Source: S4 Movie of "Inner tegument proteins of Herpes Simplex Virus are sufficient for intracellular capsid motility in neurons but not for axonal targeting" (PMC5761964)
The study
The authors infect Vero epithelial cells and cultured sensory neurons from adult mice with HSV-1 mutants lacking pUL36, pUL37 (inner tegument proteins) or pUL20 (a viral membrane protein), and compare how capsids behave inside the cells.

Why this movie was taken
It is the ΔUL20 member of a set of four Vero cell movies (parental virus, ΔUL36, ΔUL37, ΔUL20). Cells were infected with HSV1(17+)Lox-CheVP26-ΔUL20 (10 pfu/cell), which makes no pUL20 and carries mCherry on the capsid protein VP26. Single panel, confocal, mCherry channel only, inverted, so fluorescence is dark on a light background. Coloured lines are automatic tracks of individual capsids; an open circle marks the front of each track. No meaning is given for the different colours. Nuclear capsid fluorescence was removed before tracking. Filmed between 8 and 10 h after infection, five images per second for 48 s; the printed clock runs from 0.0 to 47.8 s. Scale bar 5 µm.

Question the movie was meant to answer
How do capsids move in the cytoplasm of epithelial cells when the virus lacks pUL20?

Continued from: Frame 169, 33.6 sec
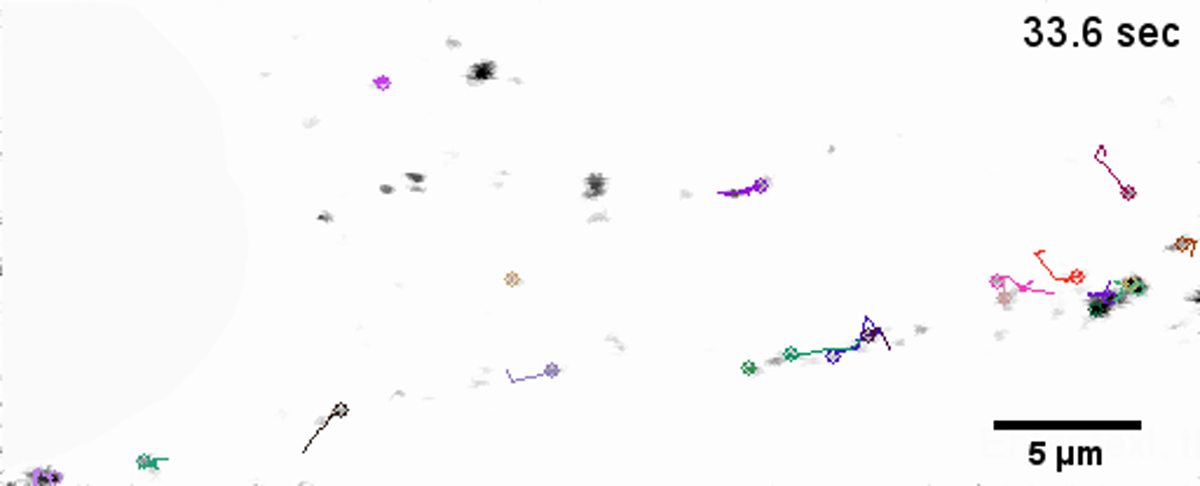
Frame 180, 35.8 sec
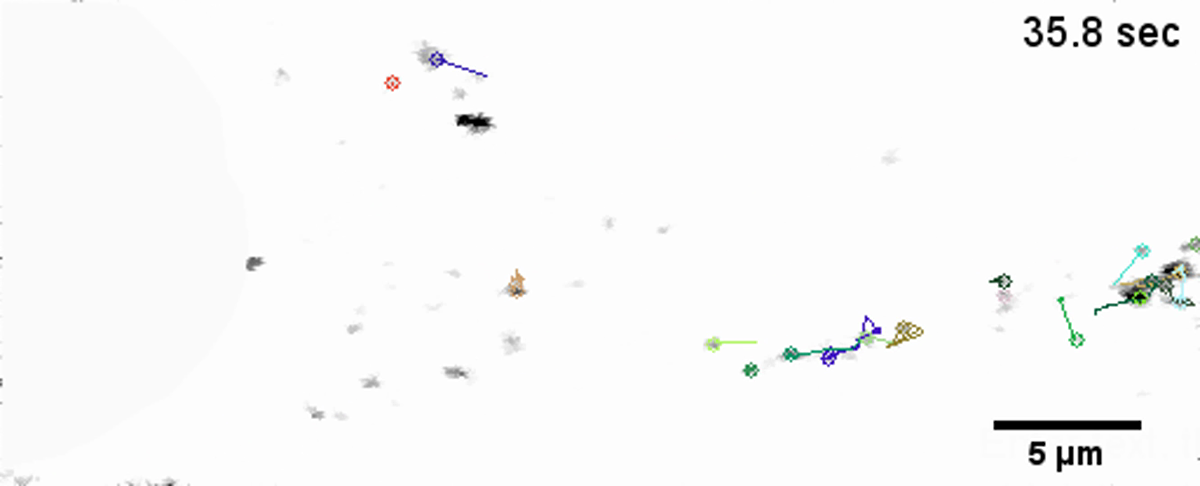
Inward transport without pUL20 proceeds in bursts, and a parked cargo can restart. The large mid-cytoplasm cluster that slowed in the last note covers about 4.6 µm toward the nucleus: a fast run until 34.4 s, a near halt until 34.8 s, then another burst reaching roughly 3 µm/s. It keeps broadly the same heading after the pause, consistent with dynein re-engaging on the same microtubule or bundle. Its parked neighbour hardly moves until 35.0 s, then sets off inward and covers about 1.5 µm in the last 0.4 s, fading as it probably leaves focus. It departs while the two are still over 2 µm apart, so contact did not trigger it.

The large accumulation spreads outward, its densest part shifting over 1 µm, while a spot beside it runs about 2.7 µm outward by 34.4 s. Uneven motor pull on loosely linked capsids could stretch it, but newly focused capsids could add to the effect. The line of slow spots stays nearly still, arguing against whole-cell drift.

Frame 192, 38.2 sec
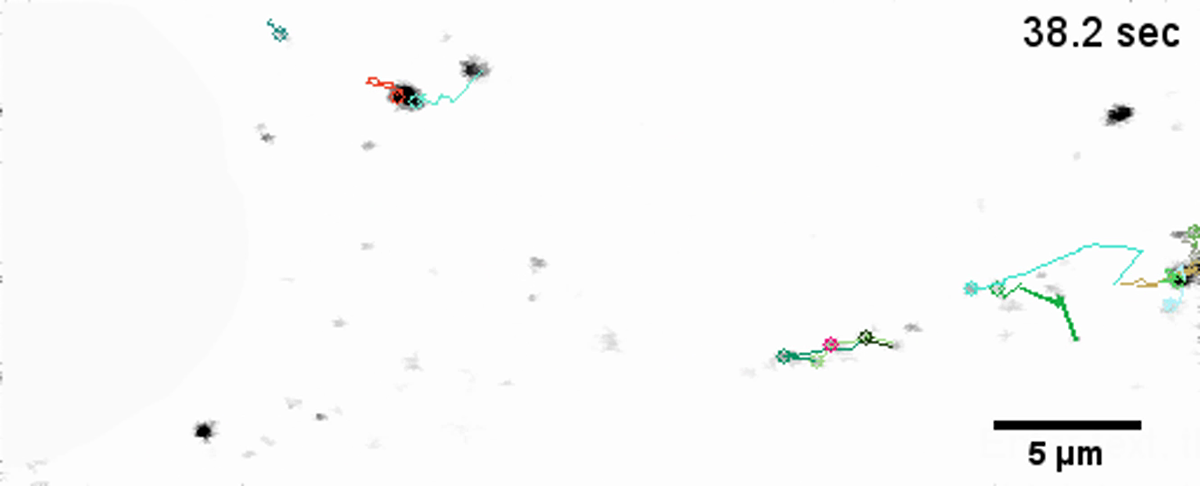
Neighbouring capsid cargos trade places without pUL20, each following its own motor balance. The large mid-cytoplasm cluster runs about 2.3 µm further toward the nucleus by 37.4 s, more slowly than before, then almost stops. Its two lobes swing round on the way, which fits linked capsids pulled at more than one point. Its neighbour instead turns back and returns about 1.6 µm outward, darkening as it comes, which supports the earlier reading that its fading was a focus change. They pass over 1 µm apart, so a simple collision is unlikely.

Inward transport continues farther out. A dark cluster enters from the cell periphery and runs about 3 µm before slowing. A track also leads about 6 µm inward from beside the large accumulation, but at 37.2 s it passes a parked spot and could have switched to it, so one long run is not certain. Dynein probably drives both. Meanwhile the accumulation shifts over 1 µm outward to the edge of view, which probably explains why nearly half its signal is lost. By the nuclear rim, one group fades, while another appears farther along and moves about 1.4 µm.

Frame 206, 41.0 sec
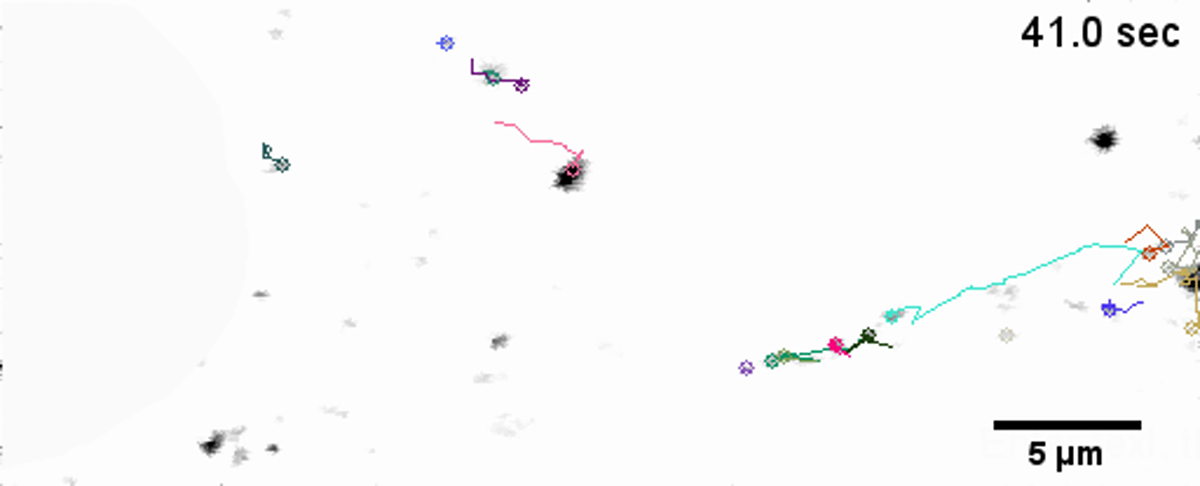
One capsid cargo makes the reverse of the recent inward trips, so long outward transport also works without pUL20. The darker mid-cytoplasm cluster, last seen nearly stopped closer to the nucleus, travels about 6 µm outward by 40.6 s at 2 to 3 µm/s with no obvious halt, then turns sharply sideways for nearly another micrometre. Kinesin probably drives the outward run, and the turn fits a crossing or bent microtubule. It passes its neighbour about 1.7 µm away; the neighbour shifts only about 0.6 µm while fading and darkening, so again their motors act independently.

The spot travelling in from the large accumulation continues almost 3 µm further, mostly by 39.6 s, then stops within about 1 µm of the line of slow spots. Those may sit on a shared structure that halts arriving capsids, but one arrest could be chance. The dark peripheral cluster only drifts about 1 µm, and the nuclear-rim cluster loosens slightly, or blurs with focus.

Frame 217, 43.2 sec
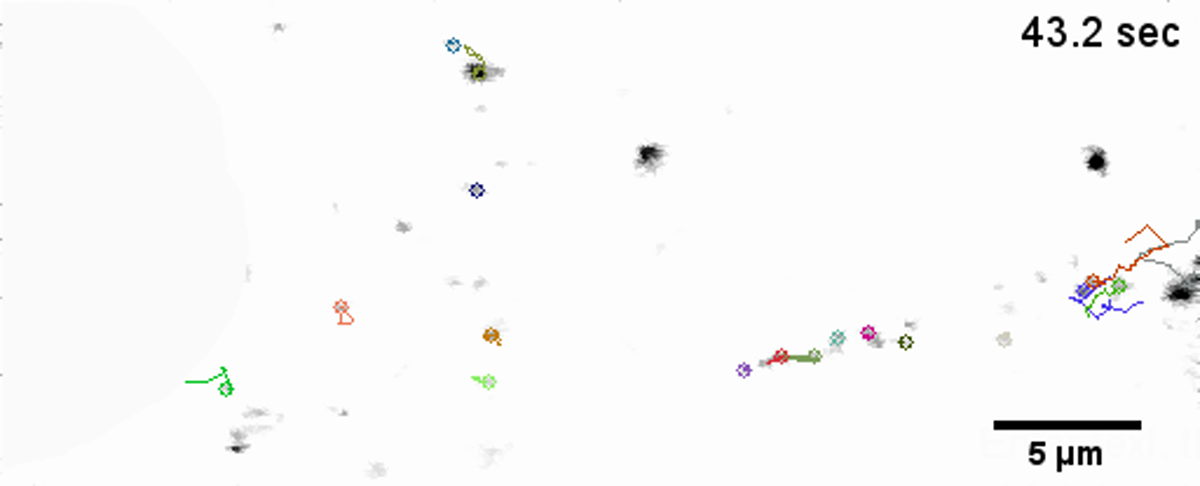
The large mid-cytoplasm capsid cargo resumes its outward trip after a pause, so without pUL20 a turn or stop again proves temporary. It shifts only about 0.6 µm until 42.4 s, then covers another 2.2 µm outward in 0.8 s, close to 3 µm/s. Just before this run it goes from compact to elongated along the coming path, as if motors, probably kinesin, pulled one end before the rest of the linked capsids followed. The tracker loses it before the run. Its neighbour darkens, probably returning to focus, but stays within about 0.5 µm.

Beside the large accumulation, a tracked spot moves about 2 µm toward the nucleus and halts near two others, so small capsid groups gather there, at least briefly. The accumulation itself shifts slightly inward. The earlier inward traveller stays near the line of slow spots until its track is lost, weakly supporting a local halt. The nuclear-rim cluster only wavers, while the dark peripheral cluster creeps under 1 µm.

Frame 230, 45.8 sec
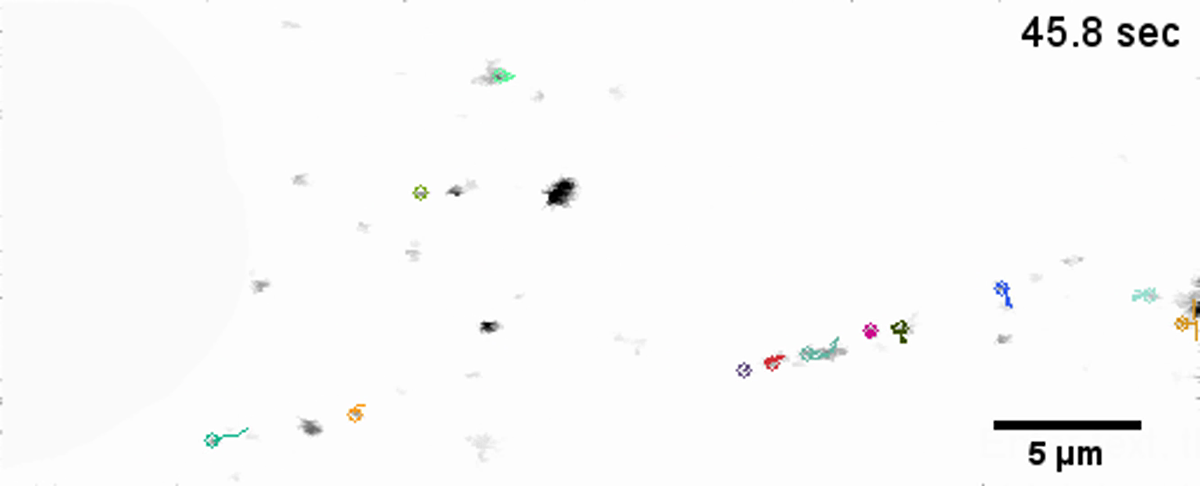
Two large capsid cargos now set off in opposite directions, so fast bidirectional transport persists without pUL20 to near the end of the movie. The mid-cytoplasm cluster barely moves until 44.2 s, then travels about 3 µm toward the nucleus, exceeding 3 µm/s between 44.4 and 45.0 s before slowing, probably as dynein takes over. The dark peripheral cluster, which had come inward and then only crept, runs about 3 µm outward between 43.6 and 44.4 s, near 4 µm/s, and is gone from view by 44.6 s. Kinesin could drive this.

The small groups beside the large accumulation part again: one track runs nearly 3 µm outward, at first along the earlier inward route, although crowding leaves its identity uncertain. That gathering was therefore temporary. The accumulation, already at the edge of view, loses about three quarters of its visible signal between 43.2 and 45.6 s, most likely because it moves out of view or focus.

At the nuclear rim, the loosened group appears to split. One part moves over 2 µm outward by 45.0 s, then slips about 1 µm back, while a fainter part retreats along the nuclear border. The line of slow spots stays nearly still.

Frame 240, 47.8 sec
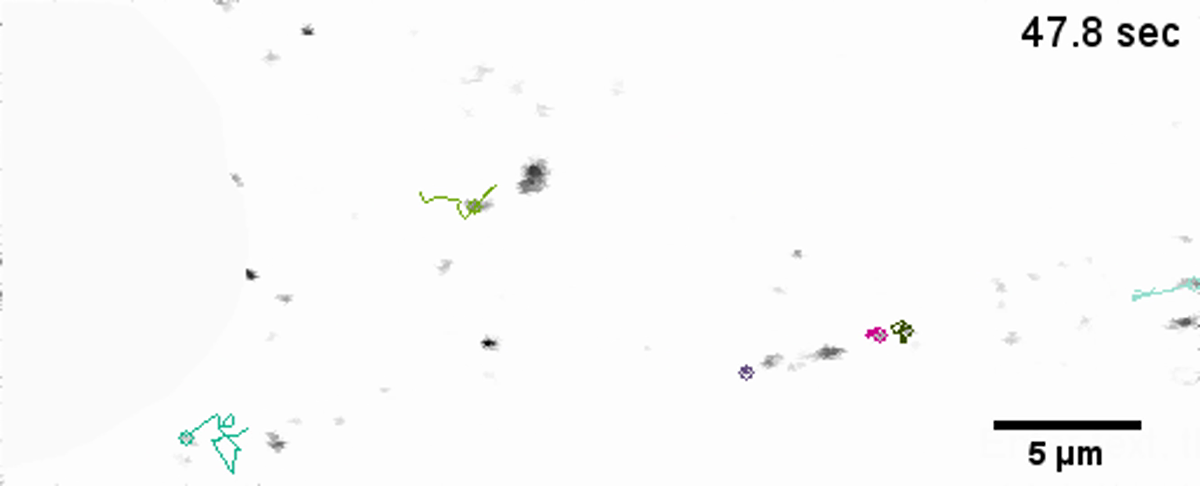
Capsids keep moving to the end of the movie, so pUL20 is not essential for fast transport in either direction in this Vero cell. An untracked spot passes beside the line of slow spots, covering about 3 µm toward the nucleus between 46.2 and 47.2 s at nearly 3 µm/s, then slows, probably after a dynein-driven run. Two small spots beside the large mid-cytoplasm cluster instead move over 1 µm outward together by 46.4 s; the tracked one's later zigzag may include a switch between them.

The large cluster creeps only about 1 µm inward and ends fainter and two-lobed. Part of the large accumulation comes back into view at the field edge around 46.2 s and is lost again by 46.8 s, too fast for capsid breakdown, so it is hovering at the limit of view or focus. The line of slow spots holds still.

Working motor transport fits pUL36 and pUL37 still being made, with pUL20 perhaps needed later, at wrapping. The parental and other mutant movies must show whether transport is normal in speed or frequency.

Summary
HSV-1 capsids assemble in the nucleus, enter the cytoplasm and acquire pUL36 and pUL37, inner tegument proteins; capsids exposing this layer bind microtubule motors in other work (PMC2900298), which would carry them to membranes for wrapping. In this ΔUL20-infected Vero cell, capsids were already spread from the nuclear rim to about 30 µm away at 0.0 s. Throughout, capsid groups alternated pauses with runs of 2 to 4 µm/s toward and away from the nucleus. The first travelling clusters had reversed by 3.6 s, and opposing cargos shared what looked like one path by 11.4 s. Long inward runs (33.6 to 38.2 s) were followed by one of about 6 µm outward, ending at 40.6 s. Dynein and kinesin on microtubules probably drove this, although neither was labelled. The large peripheral accumulation seemed to shed a dark lobe outward (4.6 to 5.0 s), stretched and shifted, reached the edge of view by about 37 s, and was largely lost from view there after 43.2 s. A line of slow spots stayed nearly still, showing that cargos moved independently of the cell.

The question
Without pUL20, capsids still move fast and in both directions, with frequent pauses, reversals and some turns. Clear examples are the inward run up to 9.4 s, opposing traffic from 9.4 to 11.4 s, the 4.6 µm inward run of one large cluster from 33.6 to 35.8 s, its outward run from 38.2 to 40.6 s, and opposite departures between 43.6 and 45.0 s. The movie clearly shows that pUL20 is dispensable for such movement here. The parental movie contains comparable straight runs, about 3 µm in 1.2 s in one case, while the few apparent runs in the ΔUL36 movie are shorter and less trustworthy. The answer is still partial: with one cell per virus, speed, run length and the moving fraction cannot be called normal. Crowding, focus changes and linking errors also make individual tracks unreliable.

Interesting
1. Many moving objects look like multi-capsid clusters that travel and reverse as units, some two-lobed. Without pUL20, unwrapped capsids may clump or gather on a shared membrane. However, the parental virus also builds a large peripheral capsid mass, so clustering alone need not be a mutant effect; the ΔUL36 movie shows mainly small scattered spots. Moderately sure they are clusters, unsure why. Correlative electron microscopy, compared with parental virus, would tell.

2. A line of slow spots stays in nearly the same place (0.0, 26.6, 38.2 and 47.8 s) while others pass. One inward traveller joined it at about 12.4 s and another stopped beside it at 39.6 s. It could mark a membrane docking site or a stretch of microtubule where capsids stall. Fairly sure it persists, unsure of its nature or that its capsids are the same ones. Co-imaging Golgi, endosome and microtubule markers, then restoring pUL20, would test this.

3. One cluster elongated along its path just before running (42.4 s), and the large accumulation stretched (15.8 to 16.6 s). Motors may pull unevenly on loosely linked capsids. Low to moderate confidence, because focus could mimic it. Fast volumetric imaging with acute dynein or kinesin-1 inhibition would help.

